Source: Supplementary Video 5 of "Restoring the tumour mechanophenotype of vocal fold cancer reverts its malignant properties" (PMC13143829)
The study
The authors compare cell lines derived from patients with early (T1, vocal fold still mobile) and advanced (T3, vocal fold immobile) vocal fold squamous cell carcinoma, and ask how the stiffness of the surface and mechanical stimulation affect their behaviour.

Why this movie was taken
It belongs to a set in which T1 or T3 cells, seeded sparsely as single cells, are filmed on soft (0.5 kPa) or stiffer (50 kPa) hydrogels or on rigid plastic. Here UT-SCC-11 (T1) cells are on plastic coated with collagen I and fibronectin, with no drug treatment described. The methods give 10,000 cells per well of a 24-well plate and a medium change every second day. One panel, label-free greyscale Incucyte ZOOM images with no fluorescent marker, ×10 objective. One image every 2 h for 116 h according to the caption (the methods say 96 h); each image appears to be repeated for several video frames. No clock or scale bar is visible.

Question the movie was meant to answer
How do the number of T1 cells and the area they cover change over several days on coated rigid plastic?

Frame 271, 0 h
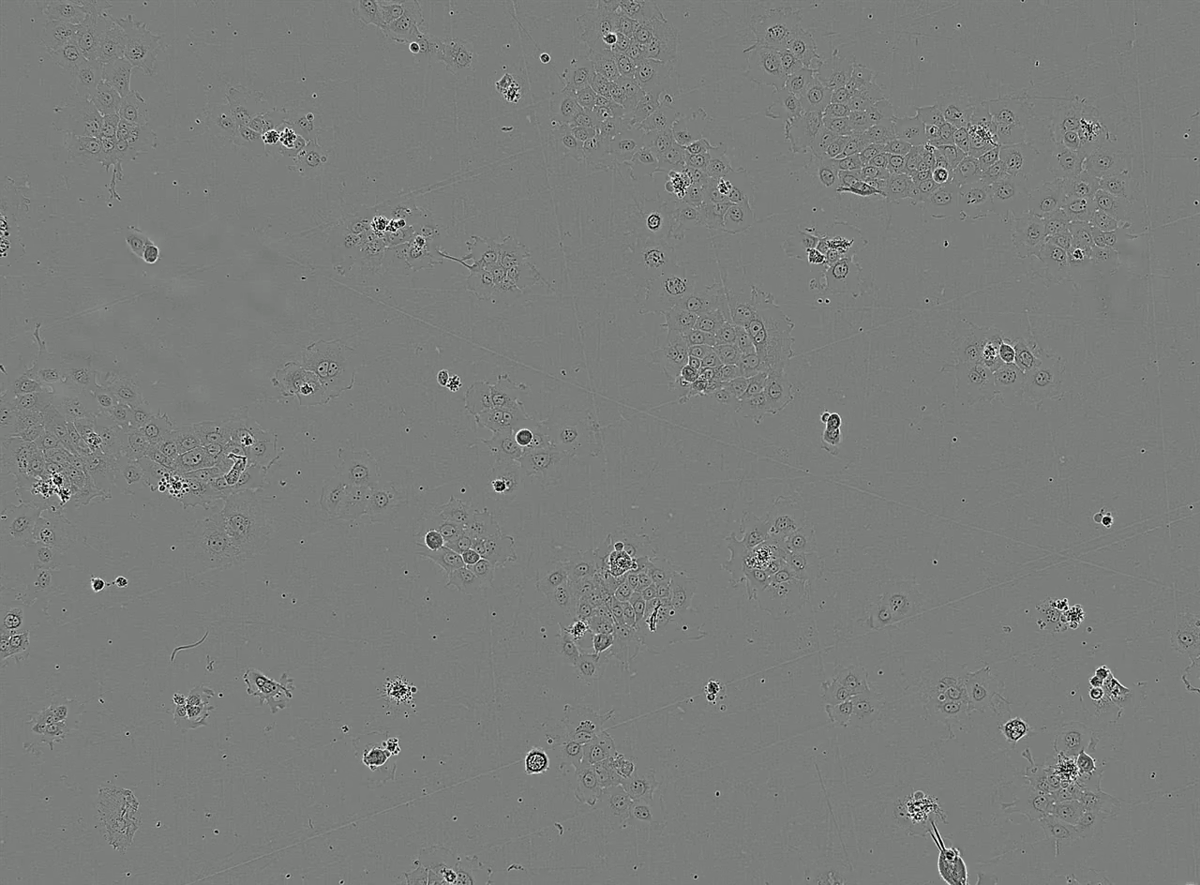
These are squamous carcinoma cells from an early vocal fold tumour, and they keep much of their epithelial character. In such cells, integrins typically grip collagen I and fibronectin, actin-driven lamellipodia spread the cell over the matrix, and cadherin junctions and desmosomes hold neighbours together. Rigid plastic resists the pull of actomyosin, which generally favours strong adhesions, spreading and cell-cycle entry. Covered area can therefore grow through division, spreading or migration, offset by death and detachment, and the movie asks how that balance plays out over days.

At 0 h the cells are already attached and flattened, mostly in cohesive islands of a few to several dozen, covering about 30% of the field. This image comes roughly 54 h into a recording that opens on scattered, mostly single cells, so they have had time to divide and gather. Real images are about 2 h apart, so labelled intervals run nearly twice too long. Within the islands, cells pack tightly around nuclei with distinct nucleoli, while rim cells fan out broad, ragged lamellae over free matrix. One very large cell beside the central island has an elongated nucleus with two nucleoli; it may be polyploid. Smooth, round, refractile cells on the islands could be in mitosis or weakly attached, whereas the grainy, blebbed clusters are probably dying cells and debris. A single image cannot settle either.

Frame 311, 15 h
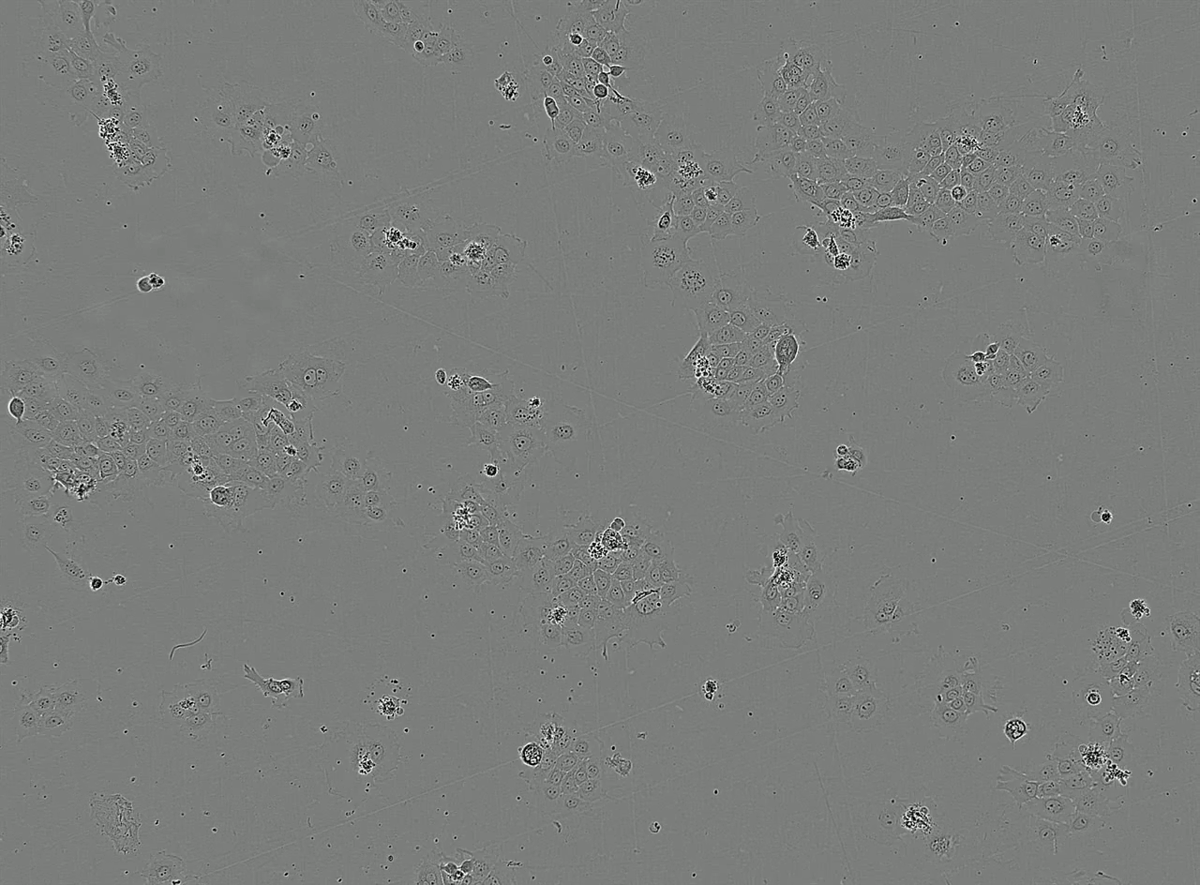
The T1 islands are growing mainly by joining up. Where neighbouring islands meet, rim cells probably lose their free edges as cadherin contacts form and damp lamellipodial protrusion. By 15 h the large upper island has joined its neighbour, two small islands above the centre have met, two more have met below it, and the left-hand sheet has reached the large two-nucleus cell that stood apart. Division probably contributes: at 4 h several cells of an island near the bottom round up, at least one with a metaphase-like dark bar, and by 7 h small flat cells fill most of their places, though daughters cannot be assigned.

Loss runs alongside. New grainy, blebbed clusters sit on several islands, probably apoptotic cells pushed out of the sheet. One replaces smooth round cells on an island below the centre, which suggests that some of those were dying rather than dividing. The giant cell beside the central island has pulled in its broad lamella and thickened into an oval, so it is losing adhesion, entering mitosis or being extruded; its fate is open. Covered area has risen only modestly, from about 31 to 34% of the field.

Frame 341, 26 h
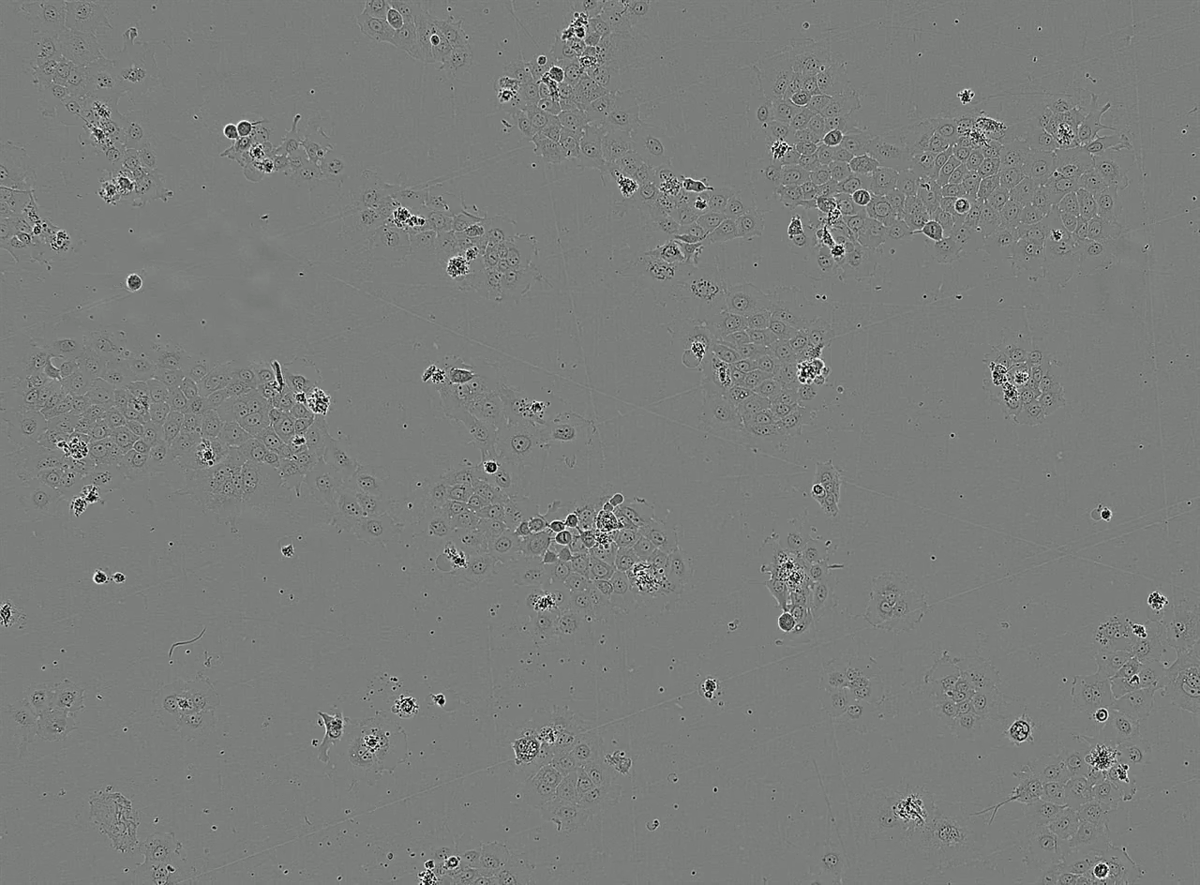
The T1 population is still growing slowly, with new cells partly offset by death. Probable divisions show on small islands: below and right of the centre, a flat two-nucleus patch now holds three or four nuclei. Just beside it a cell rounds up, then flattens again as its small island gains cells. Nearby, a clump of round cells spreads onto the matrix between successive images, about 2 h of recording, so those were viable and loosely attached, presumably engaging collagen or fibronectin through integrins.

The giant cell beside the central island was probably dying: by 19 h a blebbed cluster occupies its place. The large two-nucleus cell at the tip of the left-hand sheet follows, round and grainy by 22 h and a blebbed mass by 26 h; a faulty mitosis in a polyploid cell could explain this, though neither cell shows one. On the lower central island a broad cell retracts to a body with thin tails, then becomes a blebbed mass by 22 h. Actomyosin contraction during apoptosis could drive this, though no death marker confirms it. Neighbours keep the sheet largely closed.

By 26 h several cells there have contracted together beside older debris; mitosis, stress or early death are all possible.

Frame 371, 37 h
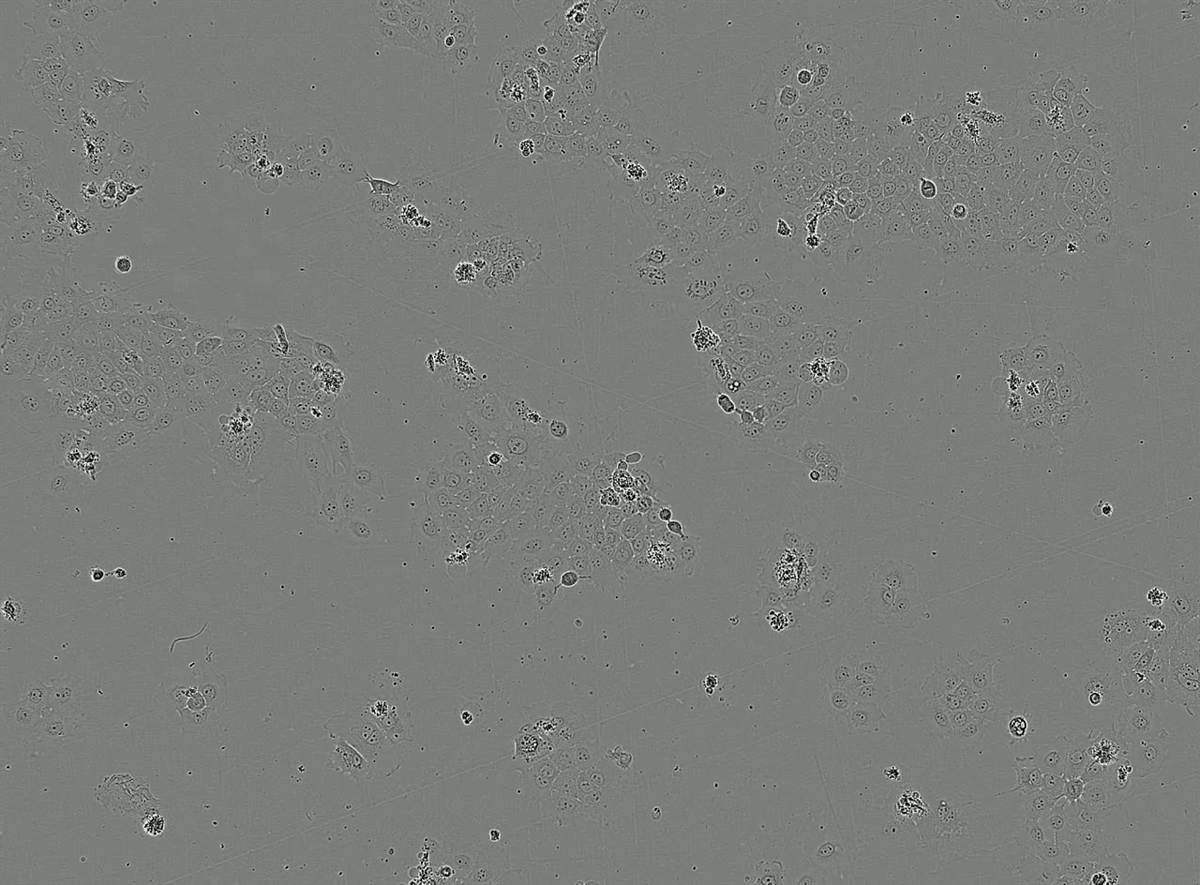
The T1 cells can contract and recover. The group that had pulled in on the lower central island lies largely flat again by 30 h, which argues against death for most of them. Angular shapes and near-simultaneous contraction fit a passing burst of actomyosin tension better than several mitoses at once, perhaps triggered by dying neighbours, as in other epithelia. A few cells at the edges of this island and the one above it to the right are contracted at 37 h.

Spreading and probable division still drive growth, and covered area reaches about 43% of the field. The small island right of centre flattens and gains nuclei, the far-right island widens, and the left-hand sheet advances to meet cells above it.

Death continues patchily. A compact cell above the lower central island becomes a blebbed mass by 30 h. By 37 h much of the small island above centre looks granular, but its rim cells keep spread lamellae, so stress or debris lying on living cells is as likely as death.

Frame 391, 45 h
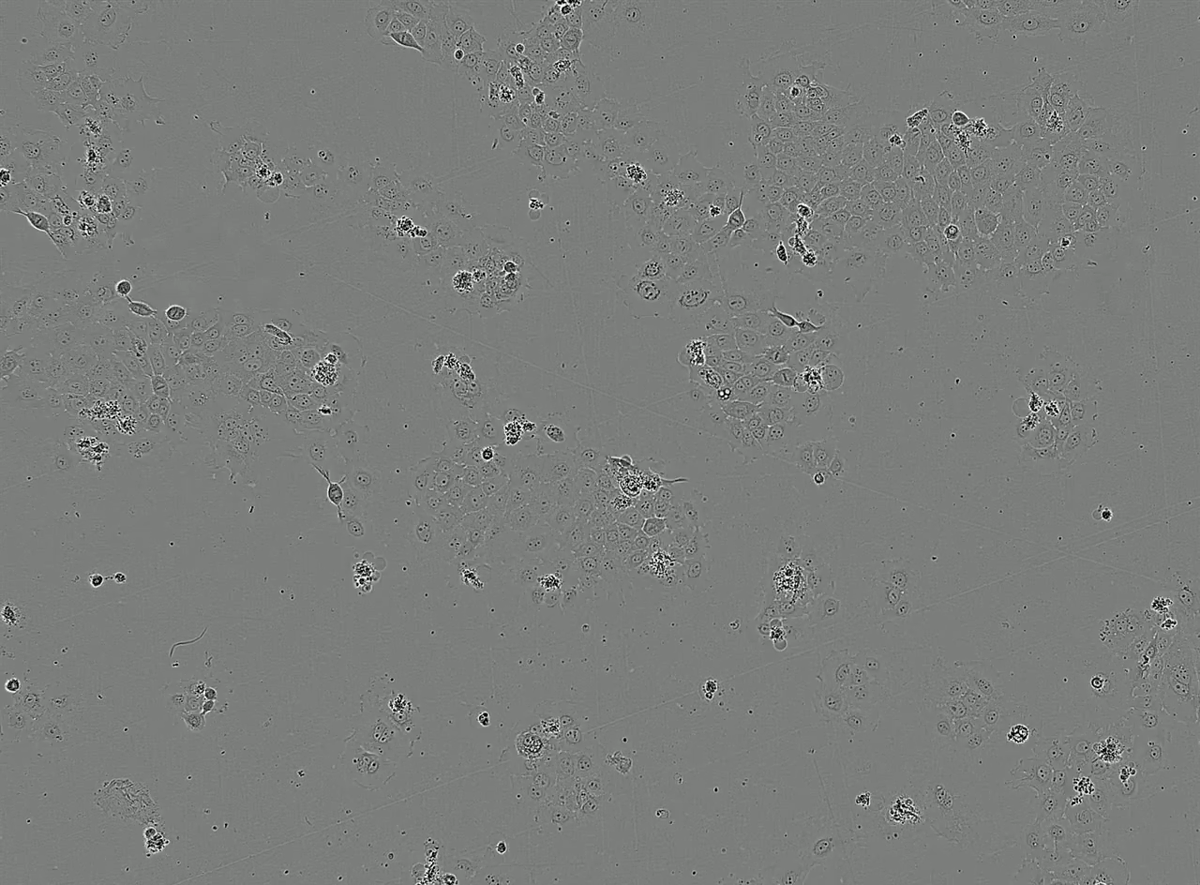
Contraction in these T1 cells is again proving largely reversible. Most cells pulled in at 37 h, on the right edge of the lower central island and the lower left edge of the island above it, lie flatter by 41 h, so their integrin adhesions probably held or re-formed. By 45 h a different set has contracted into spindles, some with thin tails: a pair on top of that upper island, and others along the left-hand sheet and the top islands. Contraction on separate islands at once could reflect a culture-wide stimulus as well as local death, but this movie cannot tell them apart.

One rounding proves fatal. A broad cell above the lower central island is a smooth sphere by 41 h and a blebbed mass by 45 h, consistent with apoptosis or a failed mitosis.

A blebbed cluster also appears on bare matrix below the left-hand sheet, probably drifted in, so not every cluster marks a local death. Covered area barely changes, suggesting that division and spreading only slightly exceed loss, if at all.

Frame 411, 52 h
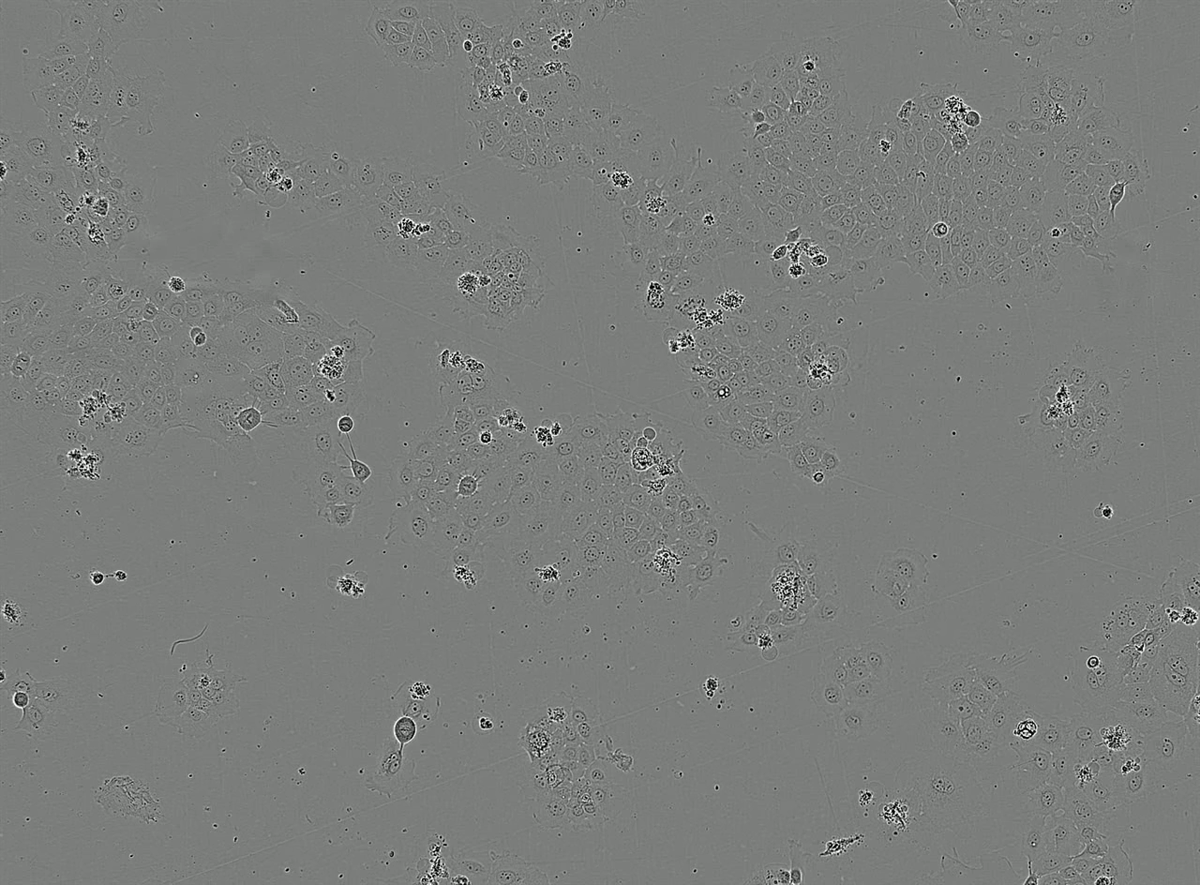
The T1 cells are still gaining ground through spreading and island contact, while death continues patchily. The small lower-left clump flattens by 48 h, and the pair right of the lower central island fans out from a narrow patch. The lower central island now reaches cells above it, and the two islands to its upper right have largely met, so cells cover about half the field.

The granular island above centre extends broad lamellae, which needs live, adherent cells, so its granularity did not mark dying cells. Other granular cells do worse: three large ones between the two joining islands have broken into blebbed masses by 52 h, probably by apoptosis.

Most cells contracted at 45 h relax by 48 h, but others round up or draw out tails at the left-hand sheet's edge and in the small lower-left-centre island. At 48 h a few rounded cells have a dark bar across the middle, consistent with metaphase, though no daughter pair can be traced. One debris cluster disappears and another arrives on bare matrix, perhaps through a medium change.

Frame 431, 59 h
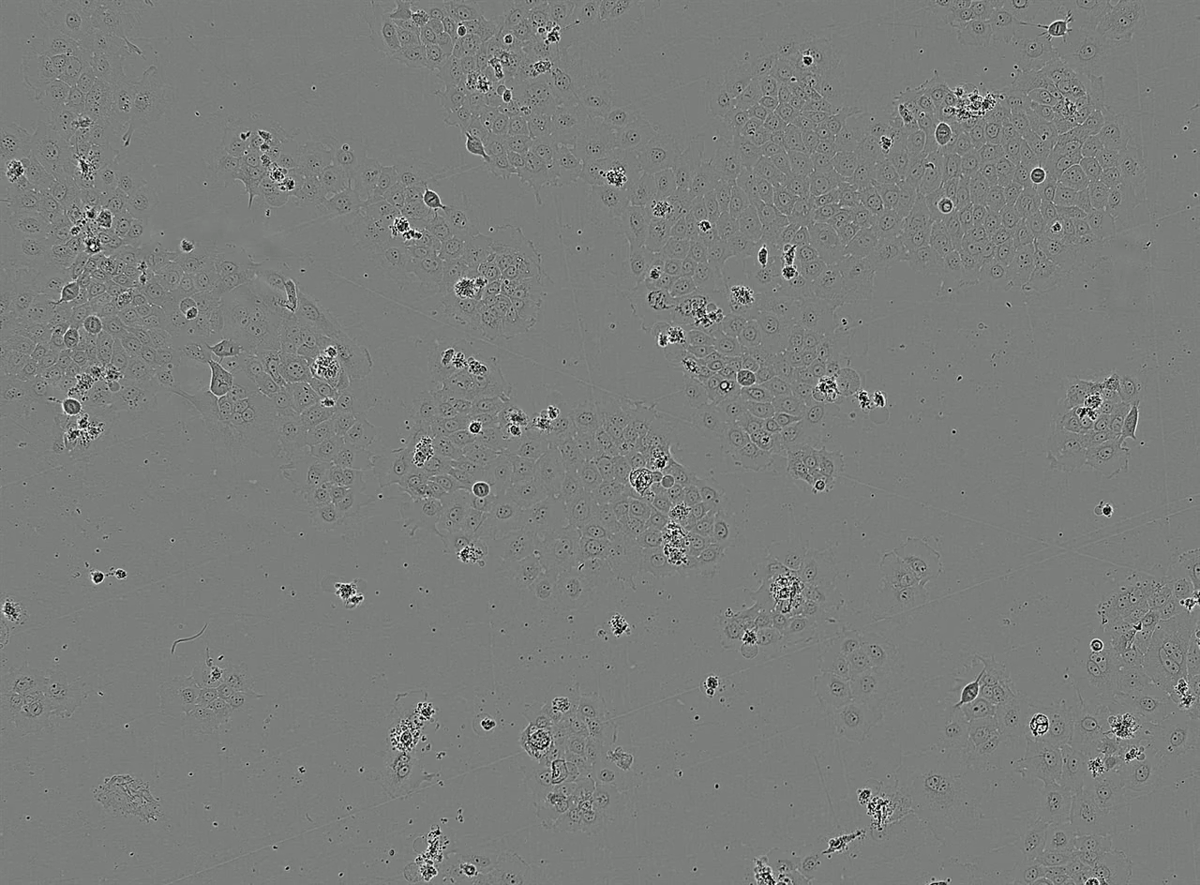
The T1 population still only slowly outgrows its losses, and rounding now leads to different outcomes. In the lower-left-centre island, the large round cell with a tail shows a dark central band at 52 h, as in metaphase, but is a grainy, blebbed mass by 56 h. Death during a stalled or abnormal mitosis would fit, although chromosomes are unlabelled. At the left of the lower central island, a rounded cell holds retraction fibres at 52 h, and a tight pair of similar round cells lies close by at 56 h. This is probably late cytokinesis, but the cells cannot be traced with certainty.

Contraction remains mostly reversible: cells at the margins of the upper right island pull in by 56 h and relax by 59 h, while new spindles form elsewhere. The lower-left clump flattens, and the strip below the left-hand sheet spreads towards the lower central island, nearly closing the gap. Blebbed remains thin out over the upper right sheet, which stays continuous beneath, so dead cells are probably shed without opening holes.

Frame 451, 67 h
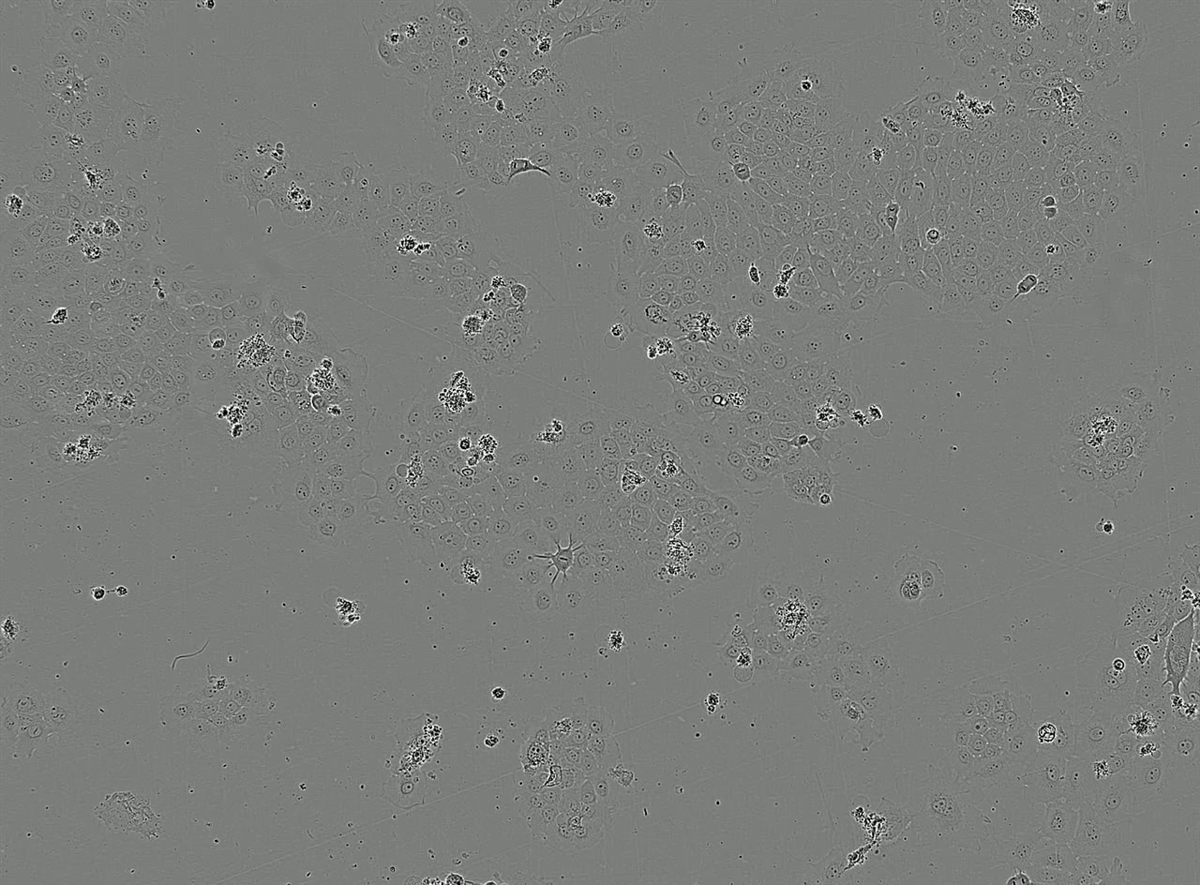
Several T1 cells appear to enter mitosis, but some die before completing it. Beside the lower central island, two large spheres joined by a thin strand each show a dark bar at 63 h, consistent with metaphase, yet blebbed masses occupy both places by 67 h. Stalled or abnormal mitosis followed by apoptosis is likely, though unlabelled chromosomes leave this unproven. In the upper right island, a tight pair of small round cells lies close to an earlier single round cell, suggesting that other divisions succeed. A star-shaped cell in the lower central island carries a central bar at 67 h, so its arms are probably mitotic retraction fibres, the tethers that hold rounding cells to the matrix in other lines (PMC7614879).

Contraction also has mixed outcomes. An angular cell at the left-hand sheet's edge is replaced by a blebbed mass by 63 h, whereas the far-right island's spindle is gone by 67 h and its cells lie flat. A giant cell at the right margin, seemingly with two large nuclei, has pulled in by 67 h, probably through actomyosin tension against remaining adhesions.

Rim cells keep spreading. The left-hand strip and the joined upper right islands now appear to meet the lower central island, and covered area gains about four points of the field.

